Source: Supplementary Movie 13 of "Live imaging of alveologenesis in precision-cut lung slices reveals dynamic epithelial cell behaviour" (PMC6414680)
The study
The authors cut 300 µm slices of lung from young mice, keep them alive in culture, and film them for hours by widefield microscopy with deconvolution, to see how cells behave while alveoli (the gas-exchange airspaces) develop after birth.

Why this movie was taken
It views two tissue types together and is a zoomed-in view related to Supplementary Movie 12. The slice is live-labelled with EpCAM-FITC antibody (epithelial cell membranes) and PECAM (CD31)-Alexa 647 antibody (endothelium of the capillary network). Green is most likely EpCAM and red PECAM; the text does not state the colours for this movie. Nuclei are not described as labelled. No drug treatment is mentioned; mice are probably postnatal day 3-4, C57BL/6. Single panel, a 3D volume view built from z-stacks (11 planes, 1 µm apart), with axes in µm; the field is about 116 by 114 µm. Stacks were taken every 15 min; the printed clock (h:min:s) runs from 0:00:00 to 12:30:00.

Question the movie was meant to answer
How are the epithelium and the capillary endothelium arranged relative to each other, and does either change in shape or position over time?

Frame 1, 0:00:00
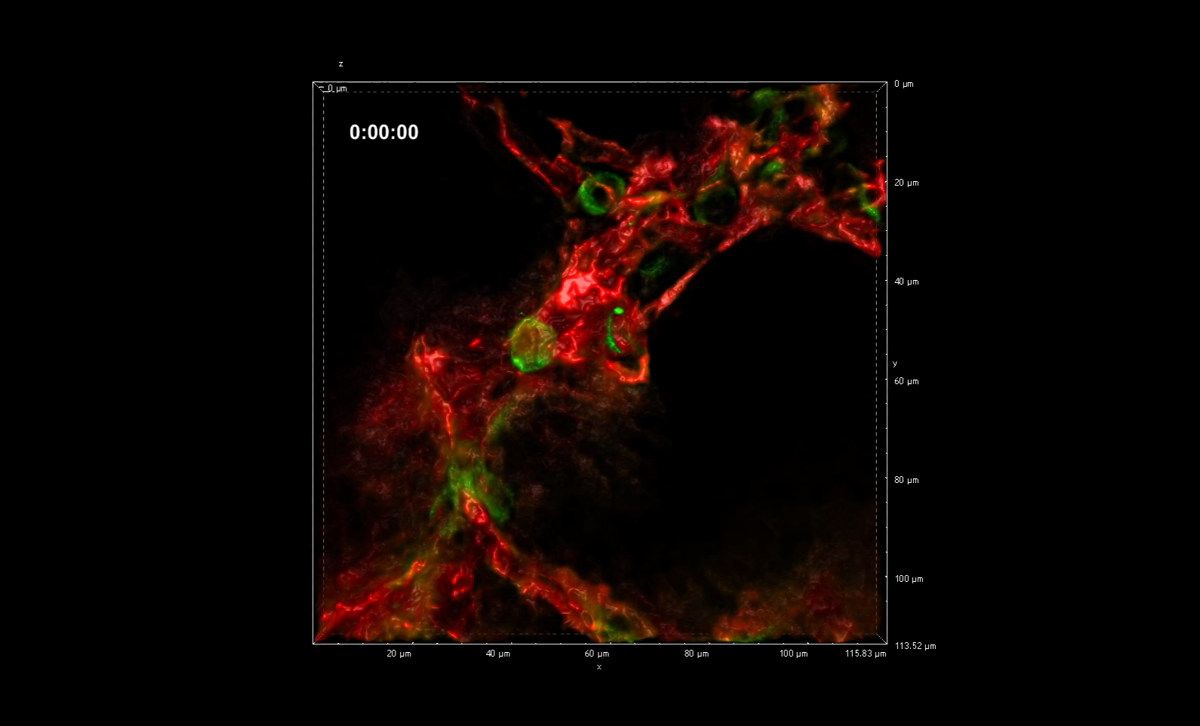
The walls (septa) between developing airspaces carry two tissues that must end up pressed together for gas exchange: an epithelium lining the air side and a capillary network within. At postnatal day 3-4, mouse septa are known to be thick and immature, with a capillary layer on each face (PMC5320013). In the classical view, ridges called secondary septa then rise from them; other live imaging favours epithelial outgrowth through mesenchymal rings (PMC11949025). The movie asks whether epithelial and endothelial cells hold or change their shapes and places meanwhile.

At the start, PECAM marks a nearly continuous endothelial mesh filling the septum that runs obliquely between unlabelled airspaces and on toward a junction with the lower walls. Thin endothelial strands border the large lumen. A short spur of the septum projects into that lumen, tipped by a looped PECAM profile, probably a capillary bend, beside a thin EpCAM line. EpCAM is patchier. It outlines several rounded cells about 9-11 µm across in gaps or at the margins of the mesh, and a cluster where walls meet below. Their size and shape suggest type II cells, whereas flat type I cells are probably too thin or weakly labelled to stand out. One rounded cell at the septal edge, beside the brightest, central endothelial patch, carries both signals, most simply because capillary lies above or below it in the projected volume. So epithelium and endothelium already interlock closely; a single frame cannot show movement.

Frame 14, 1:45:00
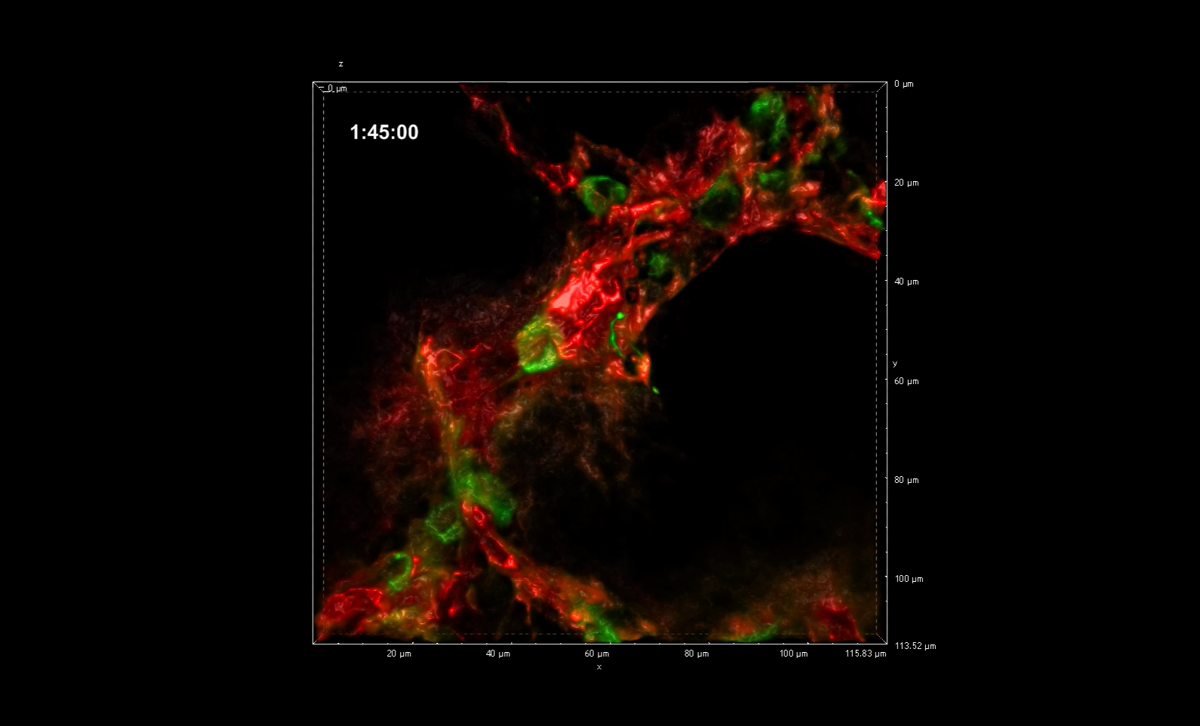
The septum keeps its overall plan for nearly two hours, but individual cells within it are not static. The rounded epithelial cell at the septal edge holds its place to within about 2 µm, yet its smooth outline becomes angular late in the interval and a faint EpCAM line appears at its base. The rounded epithelial cell higher up also flattens into a less regular shape. Such slow changes would fit cortical actomyosin activity or pulling by neighbours, though these frames cannot separate the two.

The endothelium shifts too: the PECAM strand bordering the large lumen gradually thins, while the capillary bend on the spur turns from an open loop into a ring around a small dark gap, beside the spur's thin EpCAM line. The capillary wall may be retracting or narrowing, or tilting out of the shallow 10 µm stack.

Where the lower walls meet, two EpCAM outlines emerge between about 1:00 and 1:30. The PECAM pattern beside them changes as well, a long hollow profile opening along the wall, so these cells probably came into the imaged depth or took up antibody; nothing shows division or migration along the wall.

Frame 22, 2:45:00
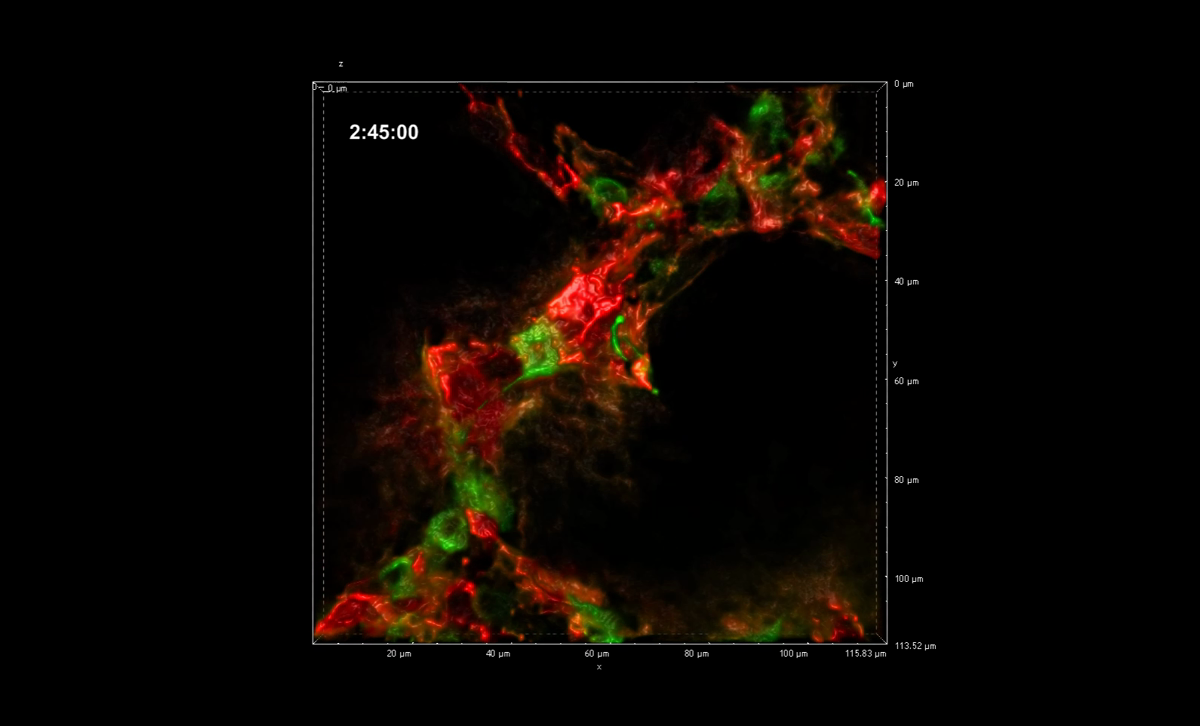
The capillary network keeps remodelling or shifting in depth around epithelial cells that largely stay put. In the upper septum the PECAM sheet gradually fades into separate strands with dark gaps, most clearly by 2:45, and the lumen-side strand becomes beaded and then very faint. On the spur, the small gap in the capillary bend closes into a compact, pointed profile, so its earlier opening was reversible and not steady growth of a loop. A dark, PECAM-bordered space opens beside the rounded epithelial cell from about 2:00, between it and the next endothelial patch along the septum, perhaps a capillary lumen or unlabelled interstitium. Endothelial cells may be adjusting their contacts and capillary calibre. However, PECAM and EpCAM outlines sharpen lower down while the upper sheet fades, so slow tilting or settling of the slice probably contributes.

The rounded epithelial cell stays in place but becomes squarer, and the EpCAM-positive extension at its base becomes distinct, perhaps a cell process or a neighbour's thin edge. Where the lower walls meet, one emerging EpCAM cell resolves into a round ring, while the adjacent long PECAM profile shortens to a compact patch. No epithelial cell visibly divides or migrates.

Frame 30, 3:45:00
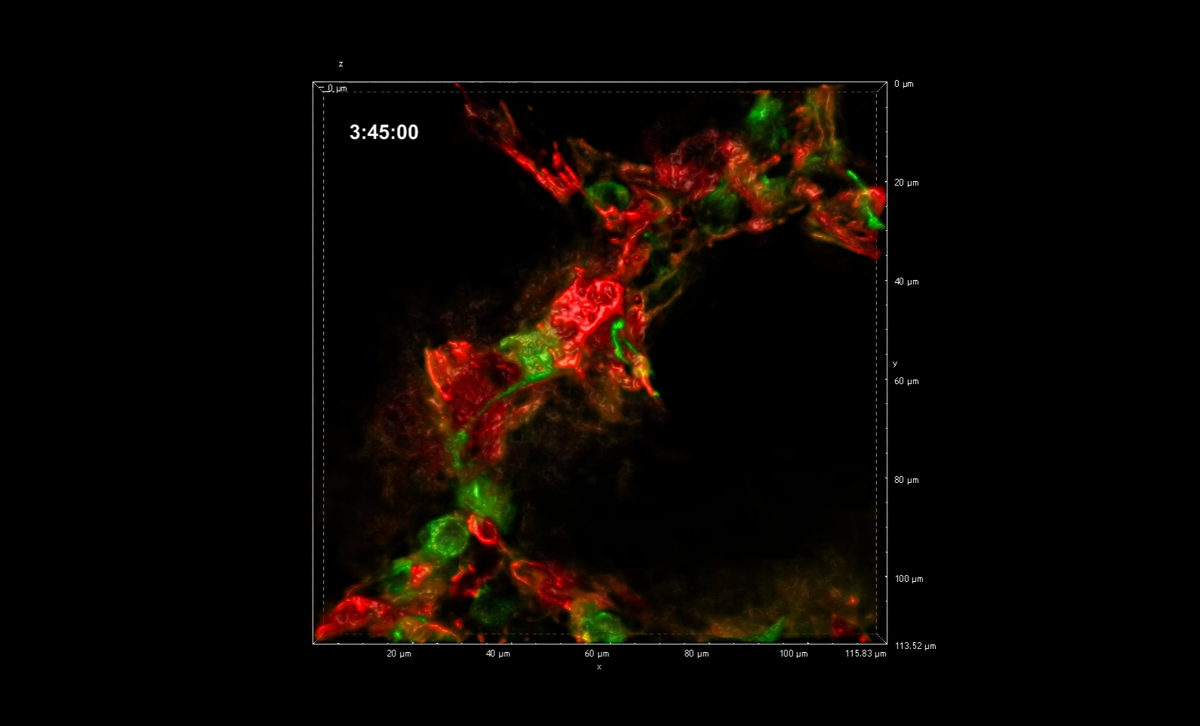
The rounded epithelial cell at the septal edge now appears to spread along the septum. Its compact body becomes less square and its outline enlarges slightly, and the EpCAM-positive extension at its base thickens and lengthens from about 3:00. By 3:45 it runs more than 10 µm along the airspace side of the PECAM-positive wall toward the next epithelial patch. This could be a cell process spreading along its matrix, but a neighbour's thin edge turning into the imaged depth would look similar, so it does not show type II cells becoming type I. The body shifts only by about 1 µm. On the spur, the thin EpCAM line is joined by a second, parallel one, outlining a narrow epithelial profile.

Beside the rounded cell, the central endothelial patch changes from an open lattice to a rounder profile with a bright rim, probably a capillary segment changing shape or tilt. The nearly lost lumen-side strand returns as two fine strands, carrying both markers, around a dark space, so its earlier fading was not lasting regression. Lower down, the compact PECAM patch now encloses a dark centre, probably a capillary seen end-on.

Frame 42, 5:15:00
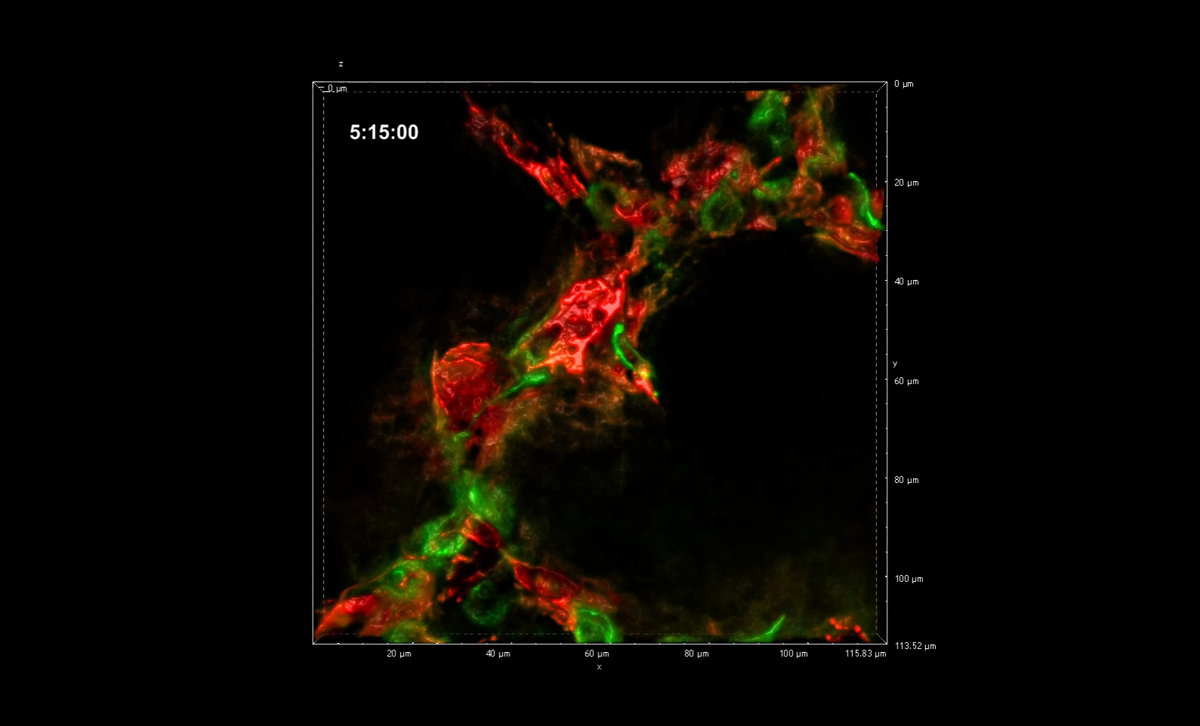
The rounded epithelial cell at the septal edge loses its filled EpCAM face gradually from about 4:15, leaving a hollow outline by 4:45 and mainly a bright band along its airspace side by 5:15. Either the cell is flattening, or its upper surface is leaving the imaged depth so that we now see its side membranes. The second is more likely, because an epithelial cell in the upper septum sharpens into a clean ring over the same period. The basal extension stops lengthening, which weakens my earlier suggestion that the cell was spreading.

The endothelium changes shape more than place. The central PECAM patch broadens from a rounded profile into an angular sheet with dark gaps, perhaps capillary lumens or the spaces between them, and it reaches toward the rounded cell's base, partly over the ground its face had covered. On the other side of that cell, the next endothelial patch rounds into a compact dome by 5:00-5:15 and the dark space between them shrinks, perhaps a capillary bend changing shape or depth. On the spur, the narrow EpCAM profile keeps its two parallel membranes over a pointed PECAM tip. The lumen-side strands dim again.

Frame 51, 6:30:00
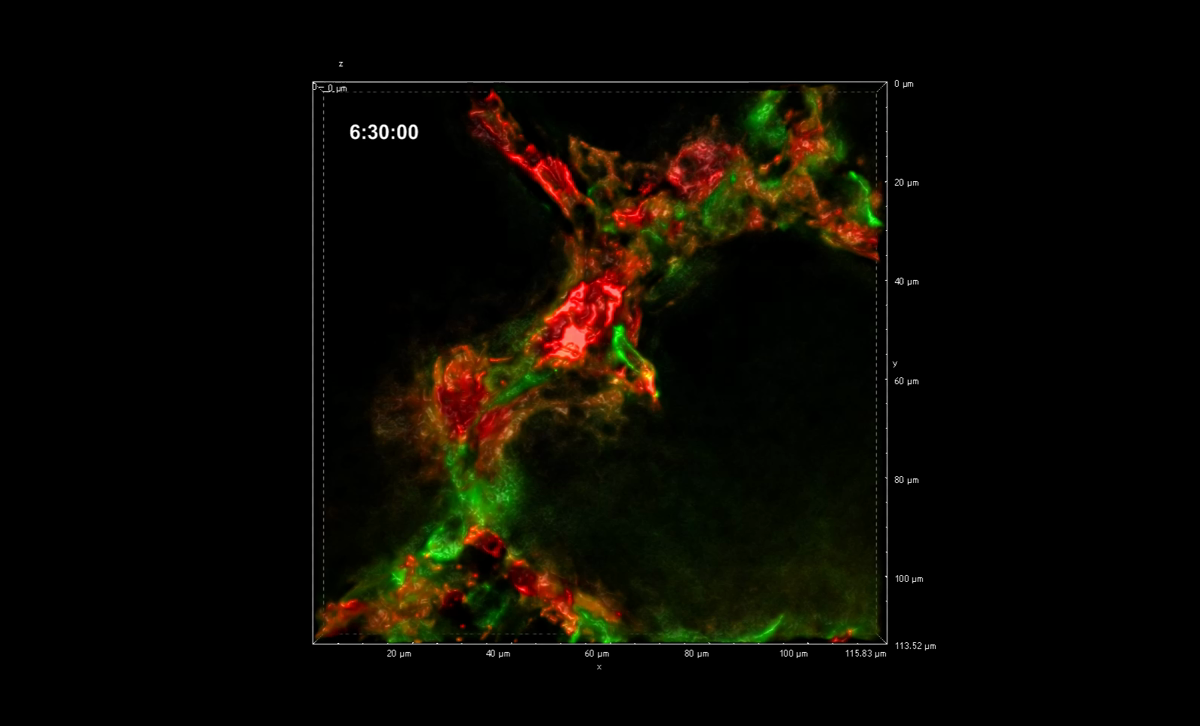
The central endothelium changes shape fastest, and reversibly. Its PECAM sheet rounds up, and the several dark gaps give way by 5:45 to one hollow bounded by a bright rim, widest at 6:00. By 6:30 the hollow is crossed by folded, PECAM-positive membrane. Its projection toward the base of the rounded epithelial cell is drawn into the body by 5:45. A capillary segment widening and then collapsing would look like this, as would endothelial cells rearranging their contacts or a new optical level entering view. No flow is visible to confirm a lumen.

The dome-shaped endothelial patch farther along the septum narrows. Above the central patch, short endothelial strands appear and then blur, so they are not evidence of stable new connections.

The epithelium stays put, but the band left by the rounded cell dims and broadens, while the spur's narrow EpCAM profile stays sharp. By 6:30 the EpCAM rings in the upper septum and lower walls also lose definition, as the lower PECAM wall turns granular. An EpCAM-channel haze now rises even over the empty airspace, which blurs weak outlines. That haze, with a depth shift or antibody internalisation, explains the loss better than coordinated cell flattening.

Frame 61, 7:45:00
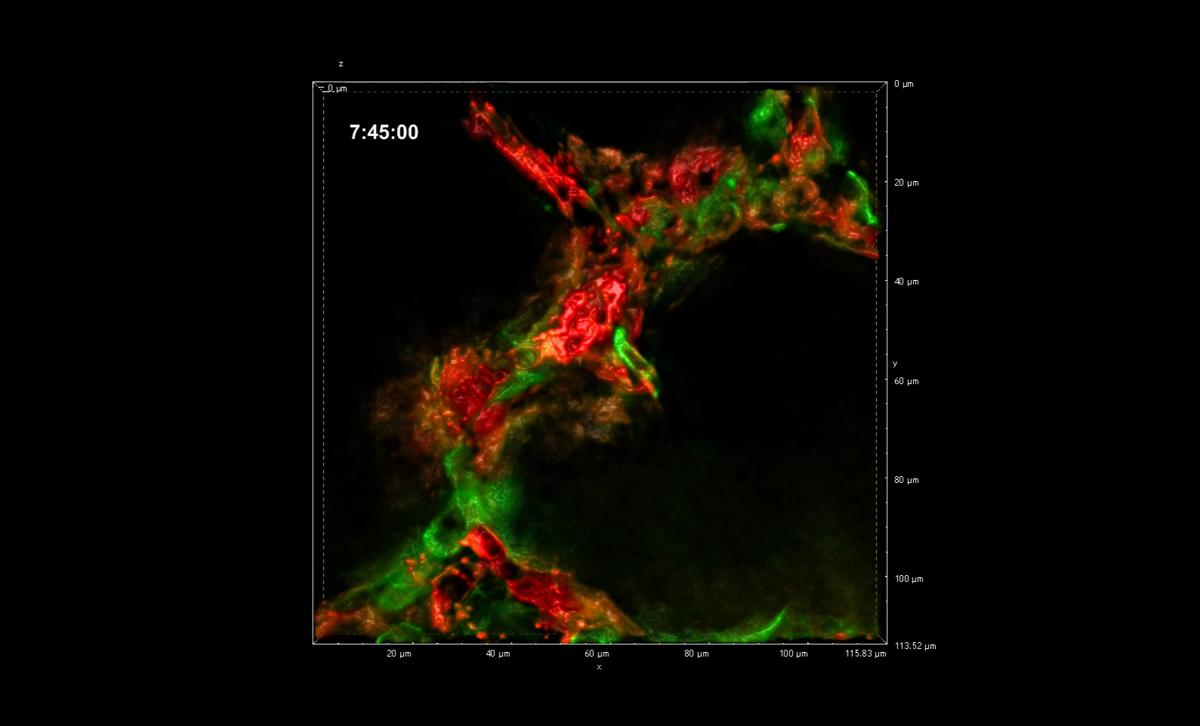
The endothelium keeps rearranging within a stable septum, most clearly where the lower walls meet. There, a compact PECAM profile elongates from about 7:00 and meets the patch below it by 7:30, so a nearly continuous endothelial strand now follows the wall. Endothelial cells may be extending along a shared capillary, or a segment that was already continuous may be turning into the imaged depth. In the central patch, the bright plaque breaks up and its folds redistribute into a finer PECAM mesh, without the patch moving away. From about 7:30 its base tapers toward the next endothelial patch, where PECAM overlaps EpCAM.

The epithelium stays anchored. The band left by the rounded cell persists, broad and dim, along the airspace side of the septum. On the spur, the narrow EpCAM profile keeps the two parallel membranes it has shown for several hours, about 4-5 µm apart over a length of 10-13 µm, suggesting a thin cell or process seen edge-on. The EpCAM ring at the lower junction regains its outline from about 6:45, which weakens antibody internalisation as the reason for the earlier blurring and favours a depth shift or the variable haze.

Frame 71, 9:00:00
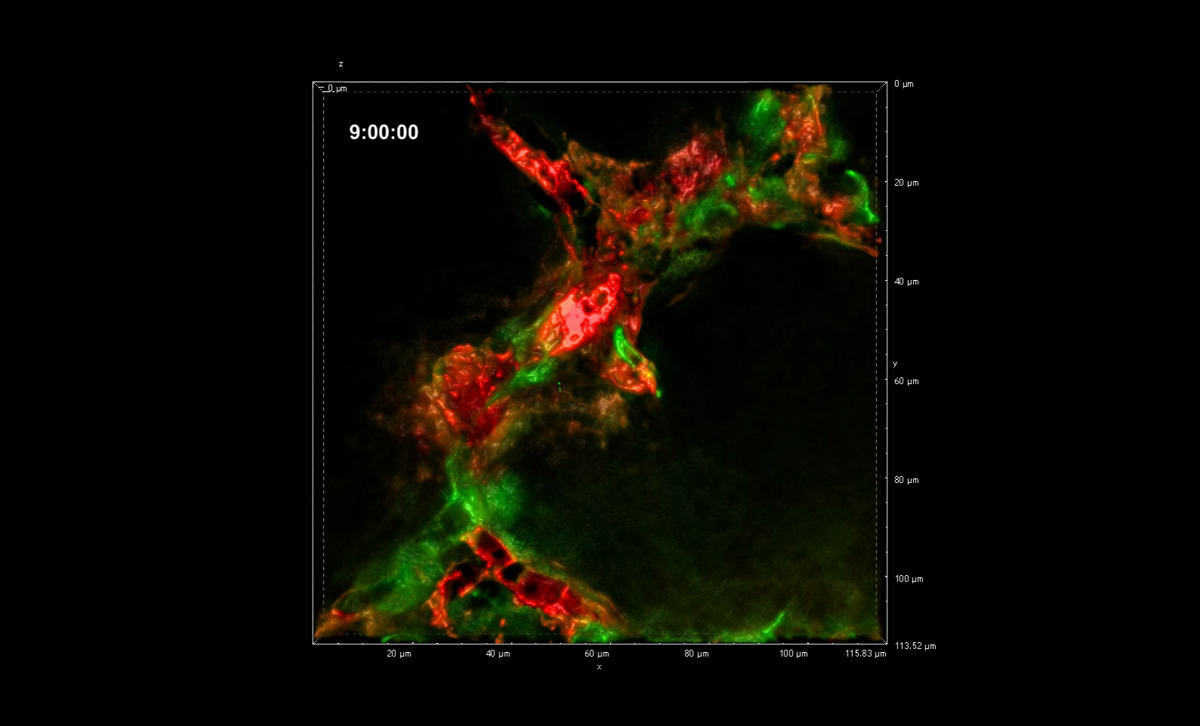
The endothelium briefly spans the gap left by the rounded epithelial cell. The taper at the base of the central patch lengthens, and by 8:15-8:45 a strand carrying PECAM, with EpCAM overlapping it, links that patch to the next one; at 9:00 a dark gap separates them again. Endothelial cells may have extended and withdrawn, but a capillary passing through the imaged depth would look the same.

Where the lower walls meet, the endothelium looks like a hollow capillary network. The PECAM strand resolves from about 8:15 into a row of dark-centred segments bounded by PECAM-positive walls, with a hollow arm branching beside it. These centres are probably lumens, though spaces between capillaries would look similar. This favours an existing capillary turned into the imaged depth over a new link. The neighbouring EpCAM ring loses its outline, as expected if different levels are in view.

On the spur, the endothelium broadens from a flat wedge into a rounded, rimmed lobe, probably a capillary bend widening or tilting, while the narrow EpCAM profile above it keeps both membranes. The central PECAM mesh keeps reworking its folds, then brightens into a plaque at 9:00, probably membrane folding or overlap.

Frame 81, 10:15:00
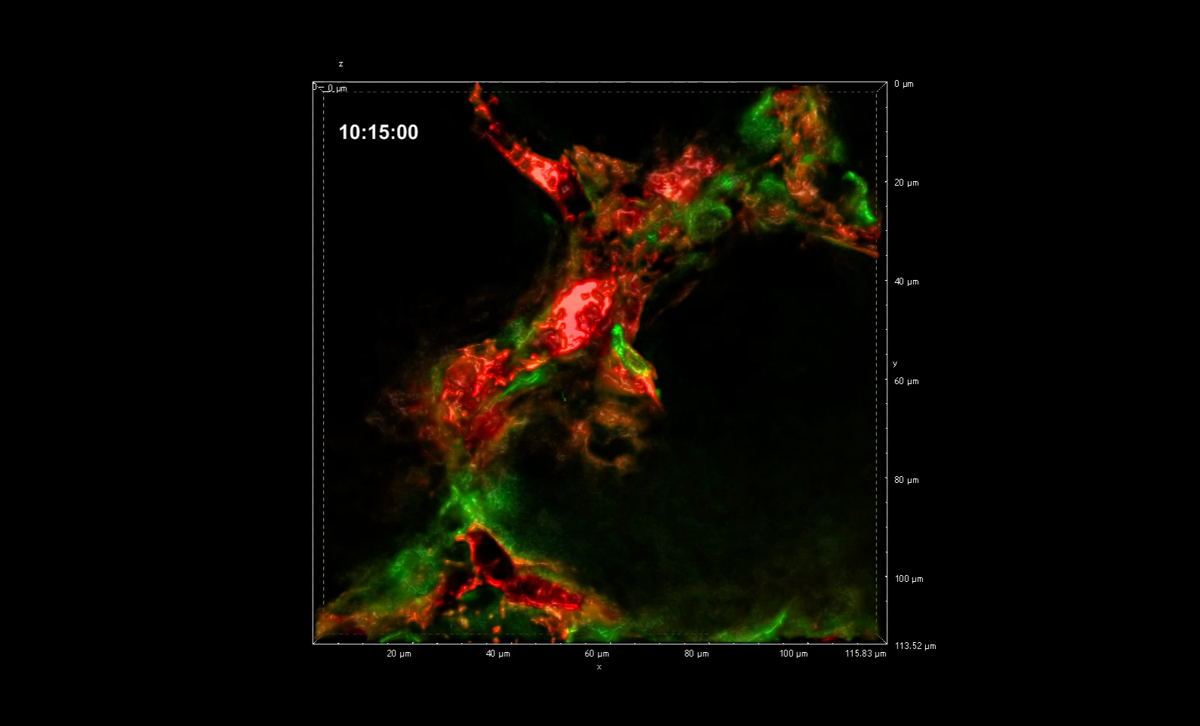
The endothelium keeps changing shape around a nearly stationary epithelium. The central PECAM plaque that brightened at 9:00 persists and broadens. From about 9:45 its base again tapers toward the neighbouring endothelial patch, and by 10:15 a thin strand nearly bridges them beside the band left by the rounded epithelial cell. A link in this place was present at 8:15-8:45 and gone at 9:00, so repeated entry of one capillary into the imaged depth is likelier than two rounds of growth and retraction.

Where the lower walls meet, the dark segments at the corner give way between 9:30 and 10:00 to one larger hollow, while the arm beyond narrows. Open communication between capillary lumens would look like this, but so would a different level through the same vessel. Below the spur, a dim ring carrying both markers appears around a dark centre from about 9:45, perhaps a capillary loop with its epithelial cover. EpCAM rings sharpen elsewhere too, so a depth shift is likelier than a new septal ridge.

The spur's narrow epithelial profile keeps its place and paired membranes. The endothelial lobe beneath it draws to a point.

